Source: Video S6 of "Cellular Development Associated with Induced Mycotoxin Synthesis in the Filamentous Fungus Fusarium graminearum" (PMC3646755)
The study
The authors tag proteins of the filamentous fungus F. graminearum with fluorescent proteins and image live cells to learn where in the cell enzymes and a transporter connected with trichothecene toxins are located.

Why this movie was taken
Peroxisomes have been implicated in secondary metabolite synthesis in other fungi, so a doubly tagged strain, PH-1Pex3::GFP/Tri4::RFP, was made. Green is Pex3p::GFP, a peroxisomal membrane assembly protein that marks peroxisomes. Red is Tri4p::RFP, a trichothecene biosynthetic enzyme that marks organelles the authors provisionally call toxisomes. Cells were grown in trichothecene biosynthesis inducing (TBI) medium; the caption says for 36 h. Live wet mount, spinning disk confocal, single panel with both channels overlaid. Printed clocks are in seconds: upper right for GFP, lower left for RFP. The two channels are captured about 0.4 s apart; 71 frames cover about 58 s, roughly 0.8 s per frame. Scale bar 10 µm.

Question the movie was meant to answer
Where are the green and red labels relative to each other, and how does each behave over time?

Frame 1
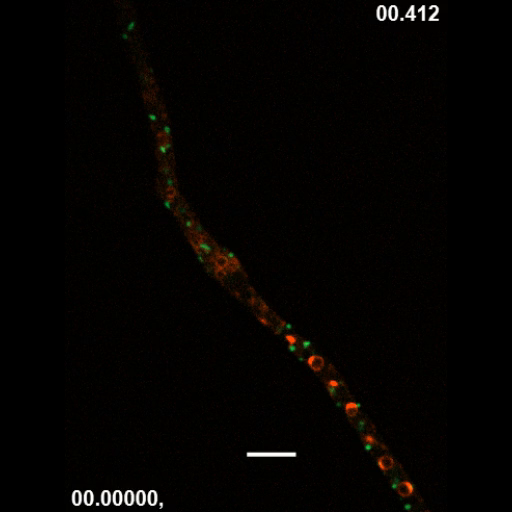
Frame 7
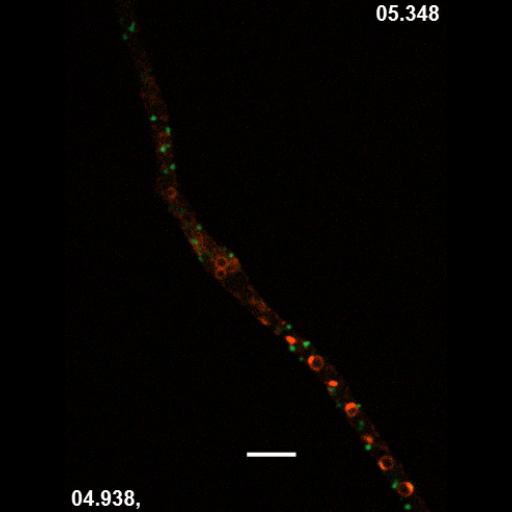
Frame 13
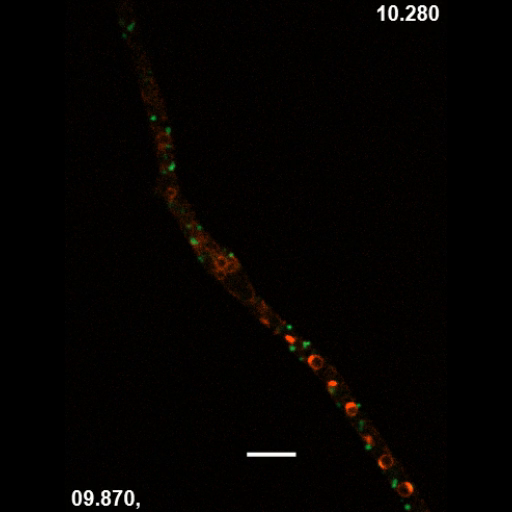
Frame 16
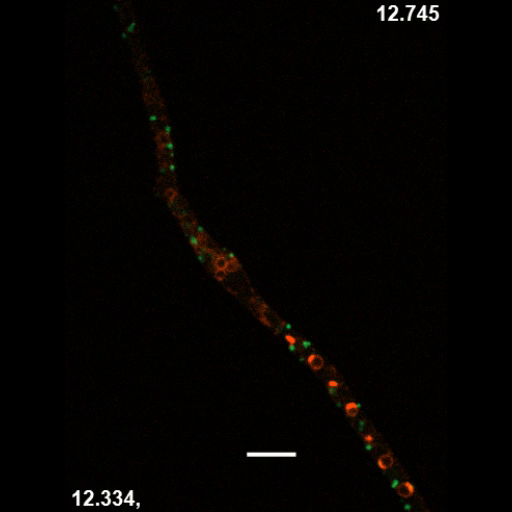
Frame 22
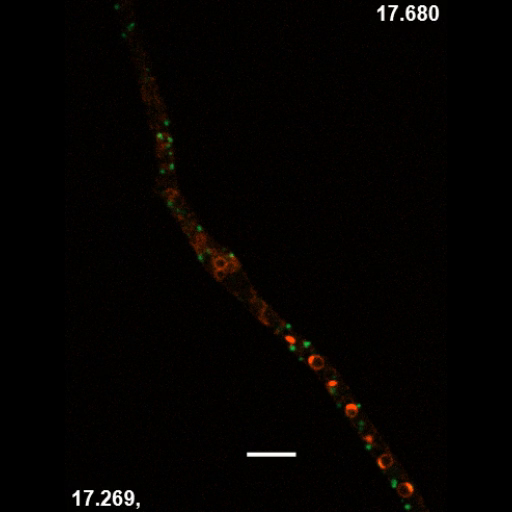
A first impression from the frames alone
Strong Tri4p bodies are almost evenly spaced, and compact bodies alternate with hollow spheres. Seen: from the boundary downward the order is compact, sphere, compact, sphere, compact, sphere, sphere. By eye against the scale bar, neighbours are about 5.5 to 7 µm apart, and the order does not change in 58 s. The first three spheres are about 12 to 13 µm apart, each pair with one compact body near the midpoint. Knowledge: multinucleate hyphae often space their nuclei, and later work places Tri4p spheres on perinuclear ER. Inference: the compact bodies may be a second, positioned ER domain between nuclei rather than randomly placed fragments. Alternatively, they may be the thick caps of nuclei whose thin rims lie out of focus, in which case the alternation is an optical sampling of evenly spaced nuclei. Only seven bodies are visible, so regularity could be chance.

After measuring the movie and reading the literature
Evenly spaced toxin-enzyme bodies: one row, unreplicated
In one stretch of one toxin-induced fungal hypha, seven bright bodies carrying a toxin-making enzyme sit about 6.5 µm apart, with solid bodies alternating with hollow ones, but five other rows measured in the same paper are not evenly spaced and the alternation is no better than chance.

The tests that would settle the cause, nuclear and vacuolar labels in z-stacks, cannot be run on this single-plane movie. What follows separates what is seen from what is inferred.

Seen: below the septum under the swelling, this Fusarium hypha holds seven bright Tri4p bodies in single file. Centres are 5.6 to 7.1 µm apart, mean 6.5, with a coefficient of variation of 0.09 by ring centre or 0.11 by fluorescence centroid. The order compact, sphere, compact, sphere, compact, sphere, sphere persists, with position jitter under one pixel. The still Fig S3 shows the same seven bodies in the same hypha.

Is the regularity more than packing? With a realistic minimum spacing of 3 to 4 µm, random placement rarely gives so even a row (p 0.0007 to 0.004); at 5 µm it is marginal (0.05). This counts against packing alone, but the row was picked because it looked regular. Only 1 of 6 rows measured is even; the other five have coefficients of 0.23 to 0.40, and neighbouring rings can lie close with nothing between them. Alternation is not evidence: one order in five alternates as well, and the test is weak. Spheres alone are uneven, at 12.4, 12.4 and 7.1 µm.

What are the two kinds of body? In a histone-tagged strain, Tri4p crescents and spheres outline nuclei while smaller ovoid bodies do not, and electron microscopy shows stacked smooth ER both on one side of nuclei and in strips and whorls away from them (PMC5347122). The compacts here are best read as these ovoids; that is inference from another strain. The rival is that they are caps of nuclei whose rims lie out of plane. Against it, none of the three compacts shows a closed rim and some solid bodies stay solid in a rotated, though clipped, stack. For it, caps and compacts overlap in size, and one crescent in Video S5 looks compact when turned. It stays open for each single body.

So a second ER domain is supported, but was already known. Its position midway between nuclei rests on two compacts, in a cell whose nuclei were not labelled. Vacuoles offer an ordinary, untested spacer: the source reports that Tri12p organelles flank toxisomes in an orderly way, and Video S2 shows large vacuoles between crescents. Spacing between toxisomes is not reported in the passages read. Many hyphae with nuclear, vacuolar and Tri4p labels would decide it.

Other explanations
1) Compacts are out-of-plane caps on evenly spaced nuclei, sampled optically. For: caps and compacts have similar half-maximum area and near-equal peaks except the dimmer body 5; the movie is one plane; faint rings upstream become clearer late in the movie; a crescent in Video S5 becomes a compact spot when rotated. Against: 0 of 3 compacts have a closed rim; some bodies in S1 stay solid as the view turns, though they are clipped; ovoids lack nuclei in PMC5347122. About 0.25; not excluded for any single body.
2) Active positioning of the second ER domain midway between nuclei. For: compacts 3 and 5 at 0.45 and 0.53 of their gaps; low CV for this row. Against: only 2 gaps; no compact between spheres 6 and 7; rings in Figs 1B and 2C lie close with none between them; even spacing in only 1 of 6 rows. About 0.08.
3) Vacuole-set spacing. For: orderly vacuole-toxisome flanking in the source, large Tri12p vacuoles between crescents in Video S2, alternating granular and smooth zones in DIC of this hypha. Against: vacuoles are not labelled here and no correlation could be tested. About 0.35 as a contributor (overlaps with the best reading).
4) Drift, repeated frames or codec artefact. Against: sub-pixel position SD, every frame pair differs, the same seven bodies in still Fig S3. Below 0.02.

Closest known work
PMC5347122 (opened, text only): closest. Same protein; histone-tagged nuclei show crescents and spheres are perinuclear and smaller ovoids are not; electron microscopy shows stacks on one side of nuclei and strips and whorls away from them. It already gives the second ER domain. What is left as new is only the even spacing and near mid-gap position in one row, not reported in the passages read.
PMC3646755 (source, opened): ordered toxisome-vacuole flanking; no toxisome-to-toxisome spacing in the passages read.
PMC10786393 (opened): enzyme overproduction alone gives spherical and crescent ER; its discussion also names ovoid structures at perinuclear and peripheral positions; no spacing in the passages read.
PMC7814972 (opened): microtubules support toxisome assembly and distribution; no interval analysis in the passages read.
PMC6065395 and PMC12456952: seen in search only, dynein and nuclear number in hyphae; not opened.

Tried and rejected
Alternation as a statistic: 7 of 35 orders are as extreme, not significant and low-powered. Even spacing as a general rule: CV 0.36 (Fig 1B), 0.40 (Fig 2C), 0.23-0.39 (right arm of S5, depending on whether a faint body is included), 0.35 (left arm of S5), 0.30 (faint rings upstream in this movie); positions in the figures and part of S5 were read by eye from displayed crops. Even spacing of spheres alone: CV 0.29. Size as a way to tell caps from compacts: overlapping. Ring fitting was used only for spheres; fits on compacts are not meaningful. Micrometre spacing in S5 was not used, only the scale-free CV: the S5 cell looks like the one in Fig 5C, and its 5 µm bar appears inconsistent with the 10 µm bar there (inference). Not run: the exclusion test on the five other rows, and any correlation with vacuoles or nuclei, which are not labelled here.

